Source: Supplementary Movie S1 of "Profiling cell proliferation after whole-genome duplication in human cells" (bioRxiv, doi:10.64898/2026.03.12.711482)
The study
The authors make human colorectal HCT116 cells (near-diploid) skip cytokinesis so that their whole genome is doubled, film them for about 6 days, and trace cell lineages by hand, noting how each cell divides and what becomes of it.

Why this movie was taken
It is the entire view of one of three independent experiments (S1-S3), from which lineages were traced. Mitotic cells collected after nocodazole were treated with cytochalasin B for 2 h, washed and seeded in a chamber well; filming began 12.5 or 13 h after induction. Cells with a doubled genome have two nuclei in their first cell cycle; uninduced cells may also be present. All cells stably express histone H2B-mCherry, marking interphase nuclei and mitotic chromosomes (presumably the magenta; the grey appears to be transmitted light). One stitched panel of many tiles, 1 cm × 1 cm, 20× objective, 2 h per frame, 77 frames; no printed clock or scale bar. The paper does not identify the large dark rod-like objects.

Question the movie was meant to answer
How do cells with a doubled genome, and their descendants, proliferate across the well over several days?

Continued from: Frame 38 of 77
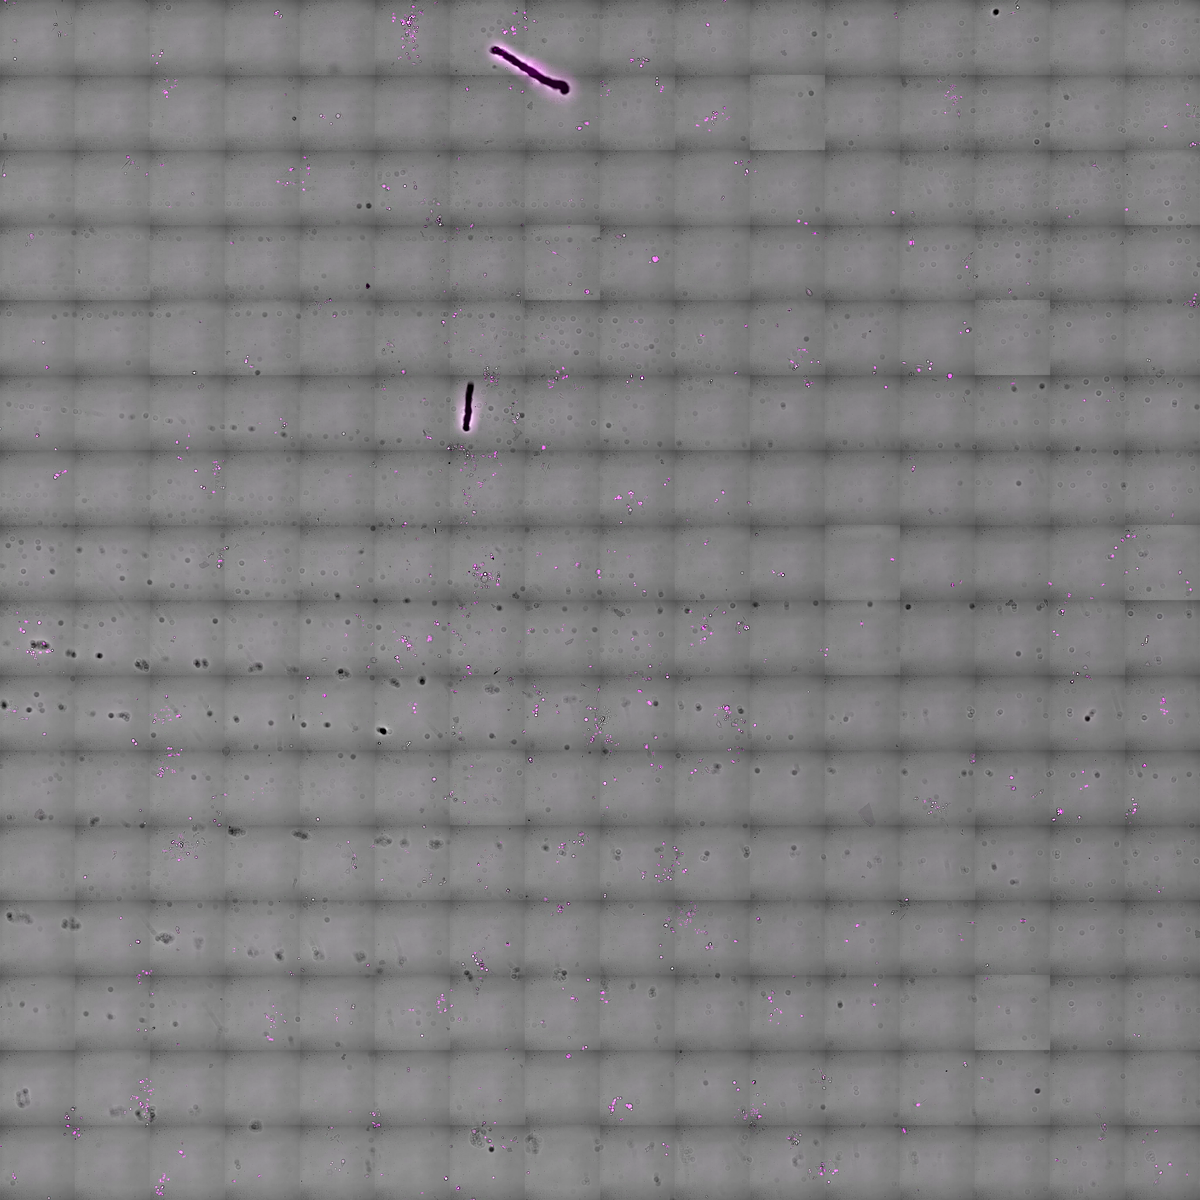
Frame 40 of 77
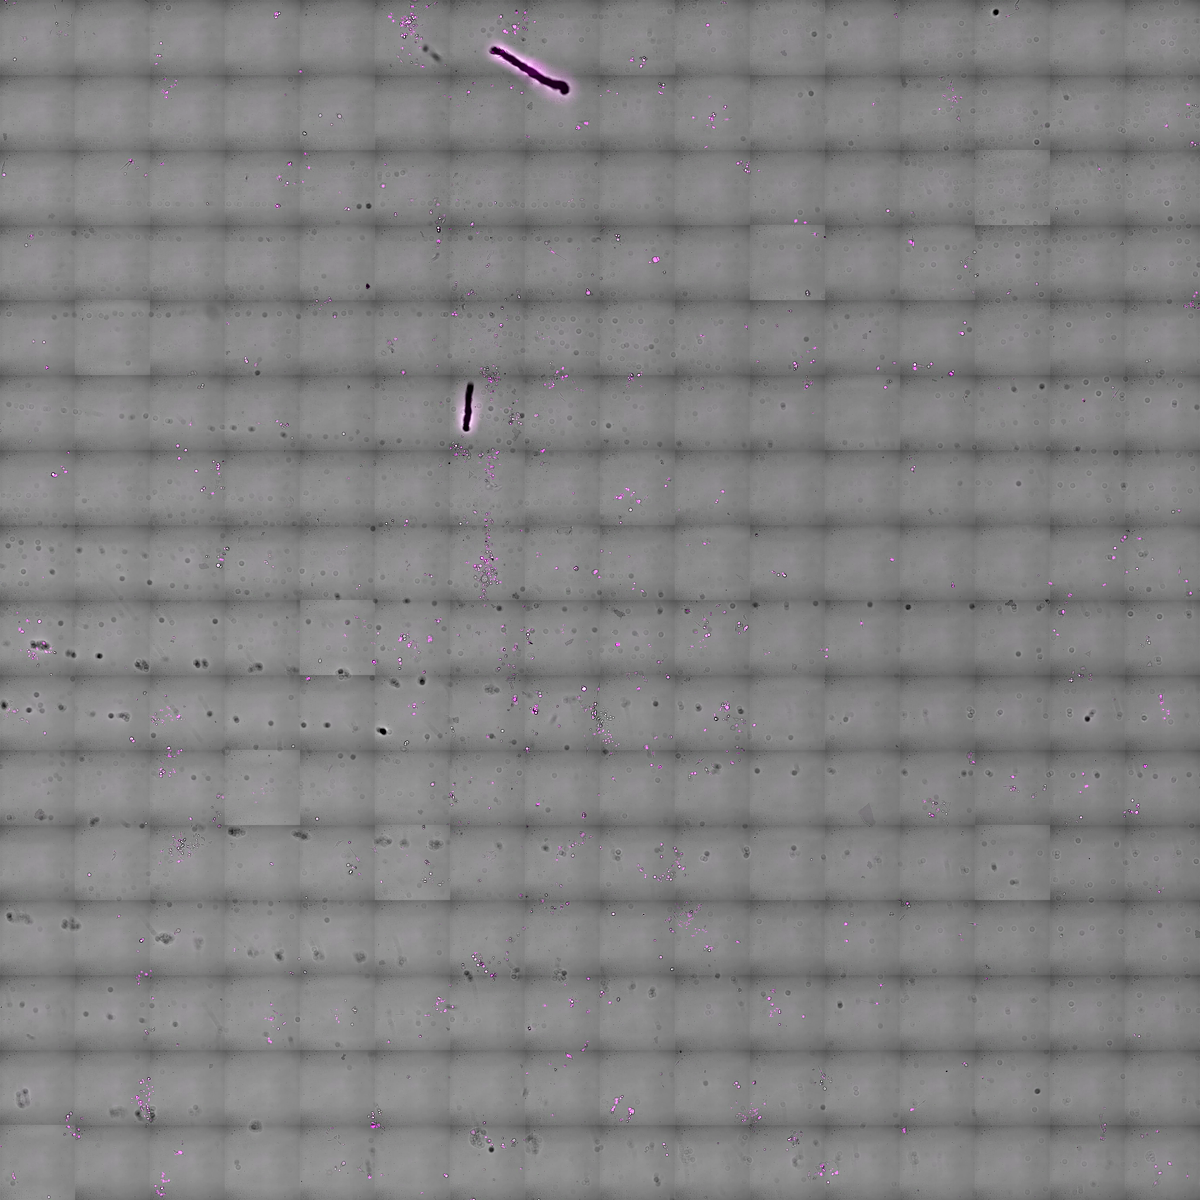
The families are mostly rearranging rather than growing over these four hours (now about 91 h). The family a little below the smaller rod stays dense, and in the last two hours H2B-mCherry points form a tail reaching up toward the next group. The tail spans roughly 0.3 mm, too far for typical HCT116 crawling in that time. Loosely attached cells being carried along, or cells already there coming into focus, are more likely, so I put less weight on my earlier migration reading of the transient column.

The group just below the well's centre also narrows into a string containing refractile bodies. One bright round cell beside it persists through the last two frames; rounding for mitosis or death would both fit.

The large bright body near the right side changes state: it loses about a quarter of its H2B signal, its outline turns irregular and dark, and a small refractile bleb appears beside it. Early death would do this, though mitotic rounding out of focus is possible. The family just right of centre loosens again; such reversible spacing says little about proliferation. The compact site above and right of the smaller rod remains one body.

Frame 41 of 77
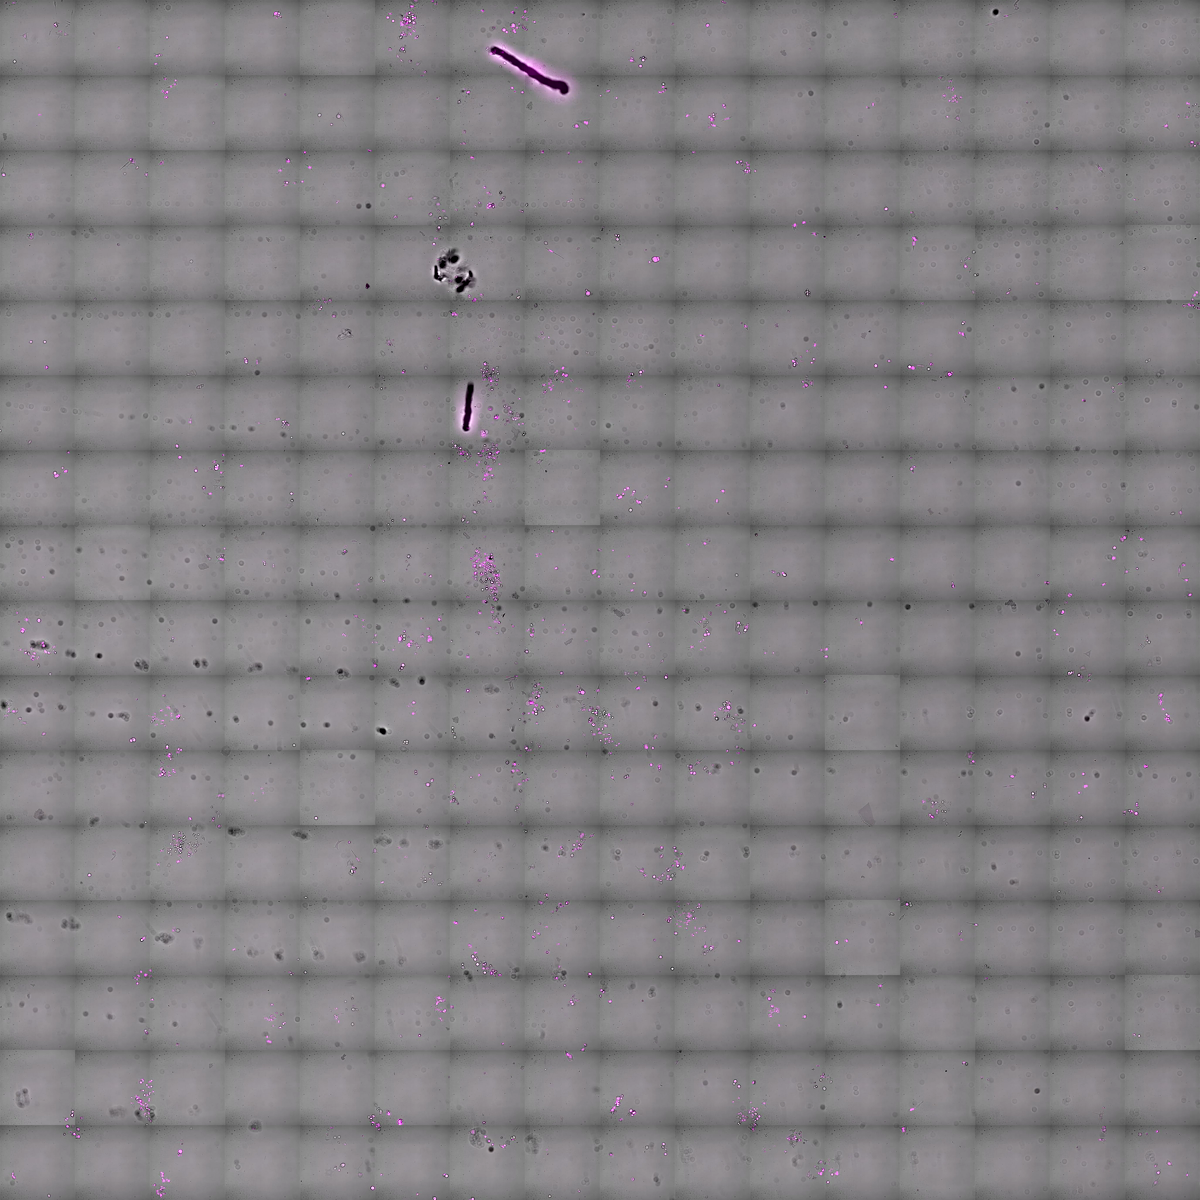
Loosely attached cells are probably being moved about and gathered in the column near the smaller rod. The family a little below the rod fills with H2B-mCherry points after only two hours (now about 93 h), too soon for division alone, and extends downward, while most of the tail that had reached above it is gone. The group just beneath the rod also fills in, with new points beside the rod itself. These sites form one column, so a shared cause such as medium flow or settling fits better than independent bursts of mitosis.

Away from the column, the apparent filling is mostly visibility: isolated nuclei that have not moved are about 9% brighter than two hours earlier, and the point count recovers a dip in the previous frame, so little of it should be read as growth.

The string below the well's centre broadens and shows more histone-positive points, so its narrowing was again reversible. A large dark clump appears above the smaller rod within one frame, probably drifting debris, which supports material moving through the medium. Most scattered families elsewhere hold their places, so attached cells are largely undisturbed.

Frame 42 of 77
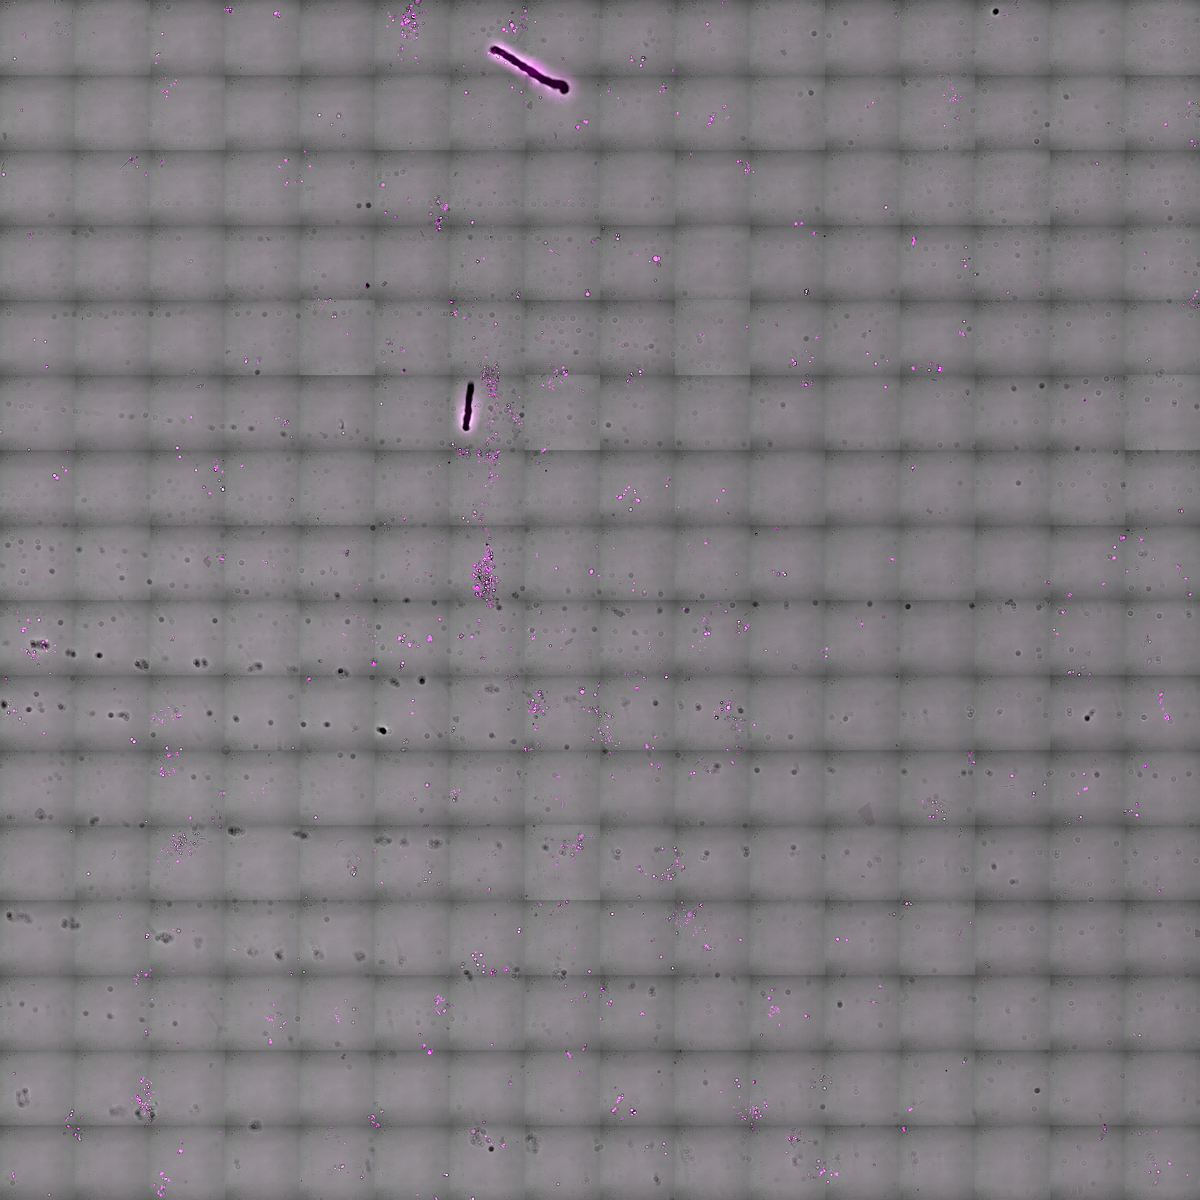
The cells in the column beneath the smaller rod are probably still being gathered as loosely attached material, rather than dividing in a burst. By about 95 h, after only two hours, the dense family below the rod has drawn into a tighter, spindle-shaped mass of H2B-mCherry nuclei mixed with many round, refractile cells, and much of its downward extension has gone. Rounded cells grip the substrate weakly, whether in mitosis or dying, so both could be among the cells collected here; the nuclei are too crowded to tell which.

Just below the well's centre, one family also changes from an elongated patch to a rounder cluster, while scattered points beneath it thin out. Most other families keep their places, and the compact site above and right of the rod remains stalled.

The large dark clump above the rod has vanished, confirming that it was drifting. A small H2B-positive group now stands out farther above, either carried there or newly in focus, so it should not be counted as a new lineage.

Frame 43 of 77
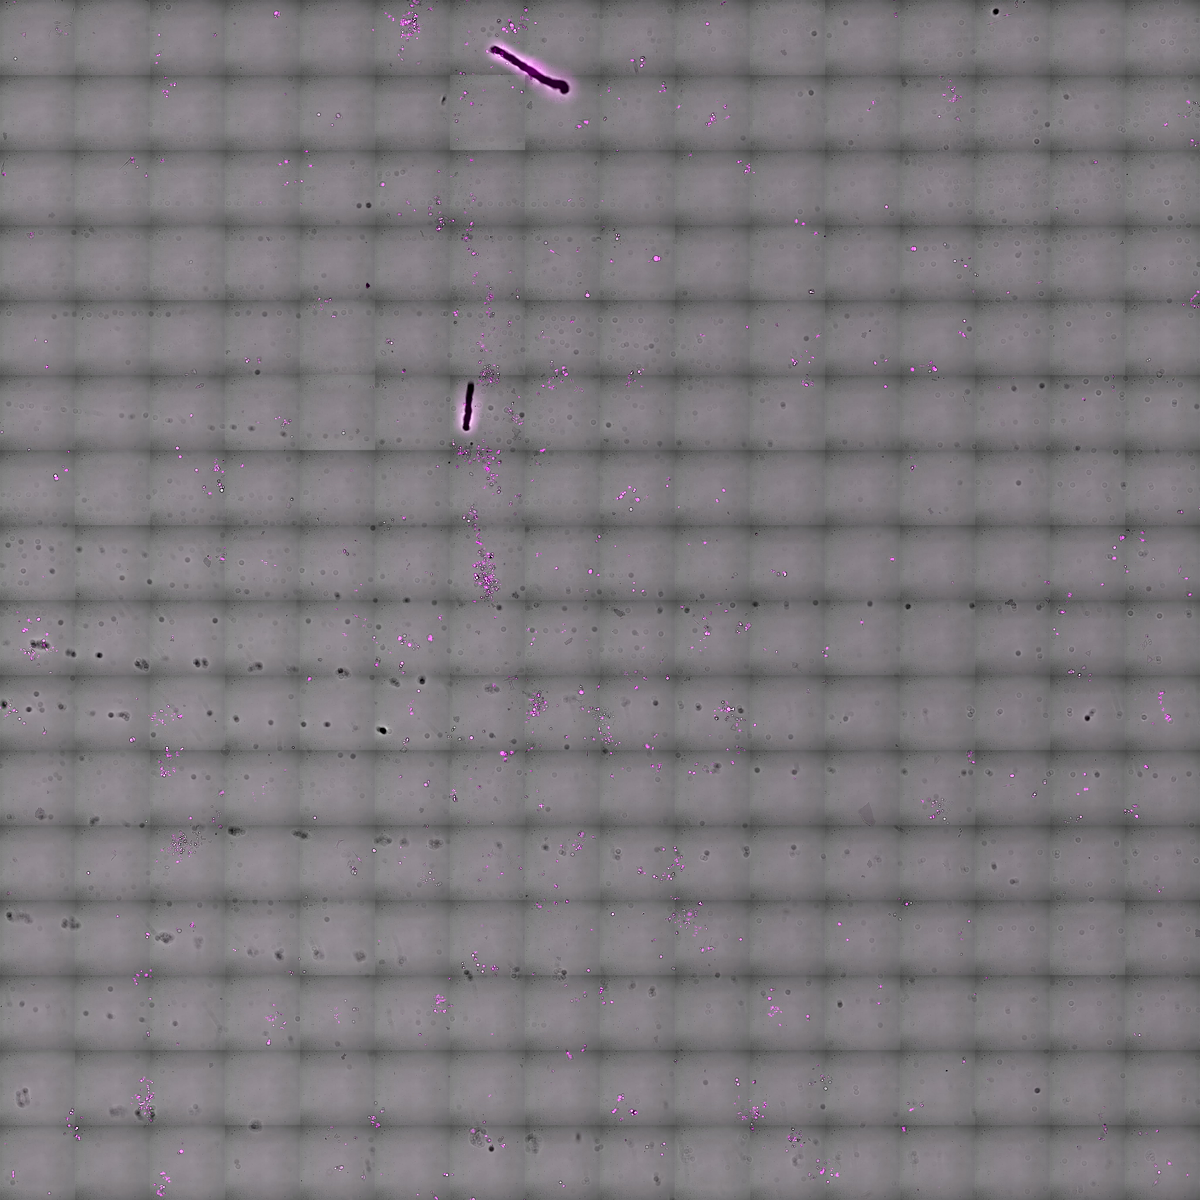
Loosely attached cells are probably being strung out along the column rather than gathered into it, so my "gathering" reading was too one-directional: they seem to shift back and forth. By about 97 h, the dense mass below the smaller rod has loosened, and H2B-mCherry nuclei again form a tail above it. Other histone-positive points now trail from beside the rod up toward the group over a millimetre above, which has itself lost its brighter points, while the strip just right of the rod has thinned. HCT116 cells could not crawl that far or divide that fast in two hours; medium flow could redistribute weakly attached cells this way, and refocusing may add some points.

Cells away from the column give the useful contrast. Most families keep their places and size, as expected for attached cells in a small fraction of a cycle, and the compact bright site above and right of the rod remains stalled. Because lineages may be mixing within the column, gains there cannot be assigned to one founder.

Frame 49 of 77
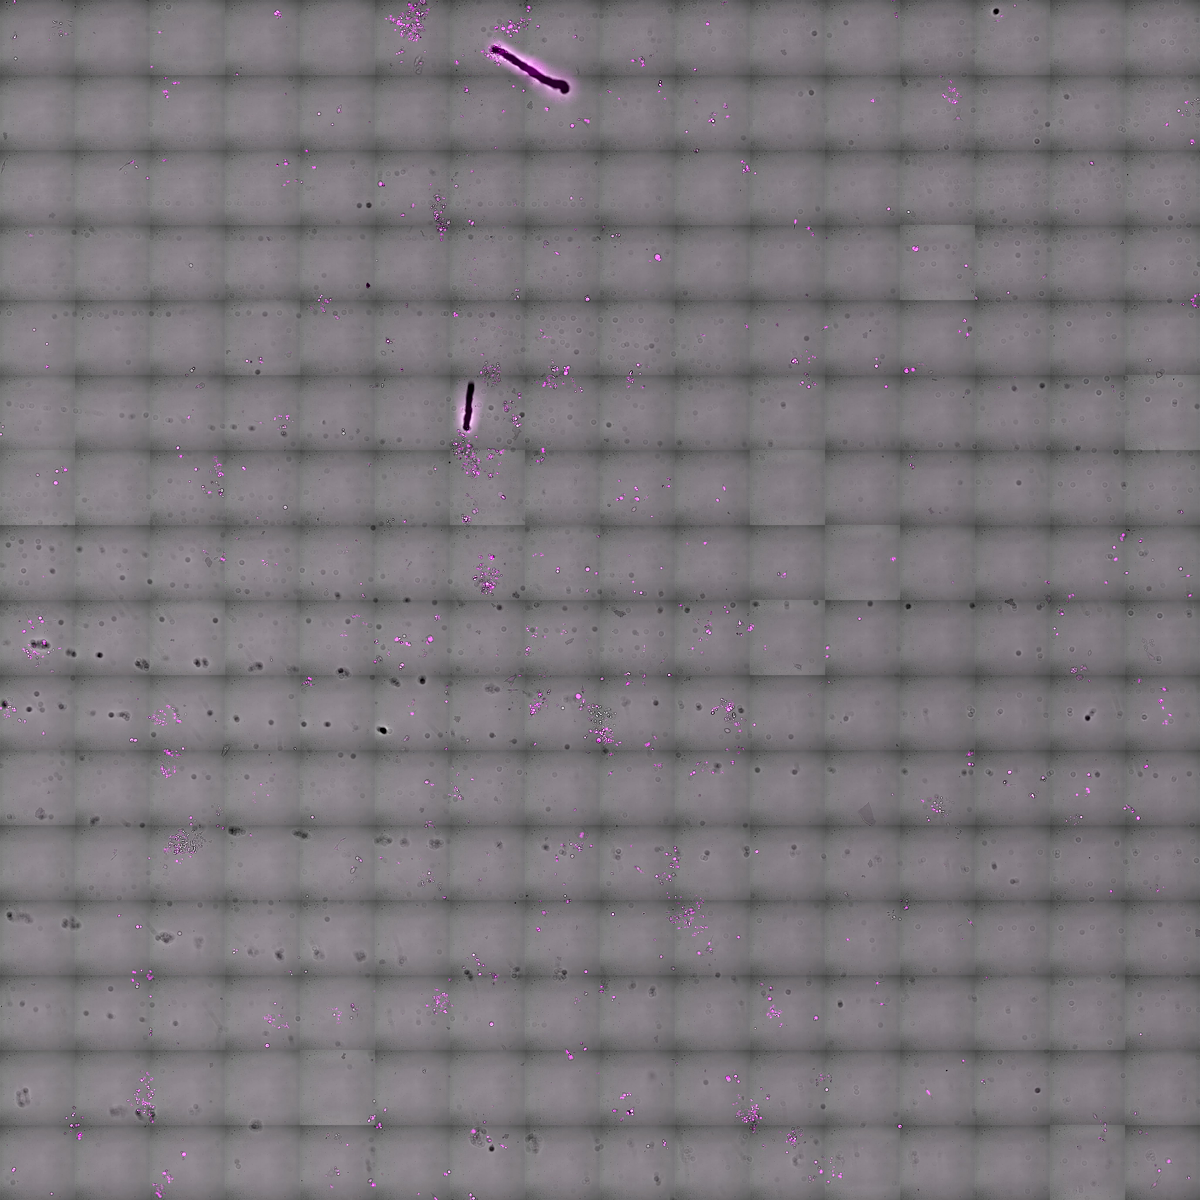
Attached families continue to grow while the loose column clears, which separates proliferation from redistribution. By about 109 h, roughly half an HCT116 cycle or more later, the family left of the larger rod holds a fuller, denser patch of H2B-mCherry nuclei, and the colony near the bottom of the well gains even more, its histone signal rising by about two thirds. The family at the left edge beside the dark bodies does not gain. A subset of cells dividing would do this, with daughters kept together by adhesion.

In the column, by contrast, the trail above the smaller rod has gone, and the mass farther below has lost about a third of its H2B signal. Nuclei now sit closer together just beneath the rod and in the group more than a millimetre above it. This supports passive movement of weakly attached cells; losses here need not mean death.

Just below the well's centre, a patch of refractile cells with little histone signal lies beside a bright H2B-positive cluster. The patch becomes larger over these twelve hours, so living cells that express little reporter fit better than a dying remnant; defocus is still possible. Most small families on the right barely expand, and the bright site above and right of the smaller rod remains one body.

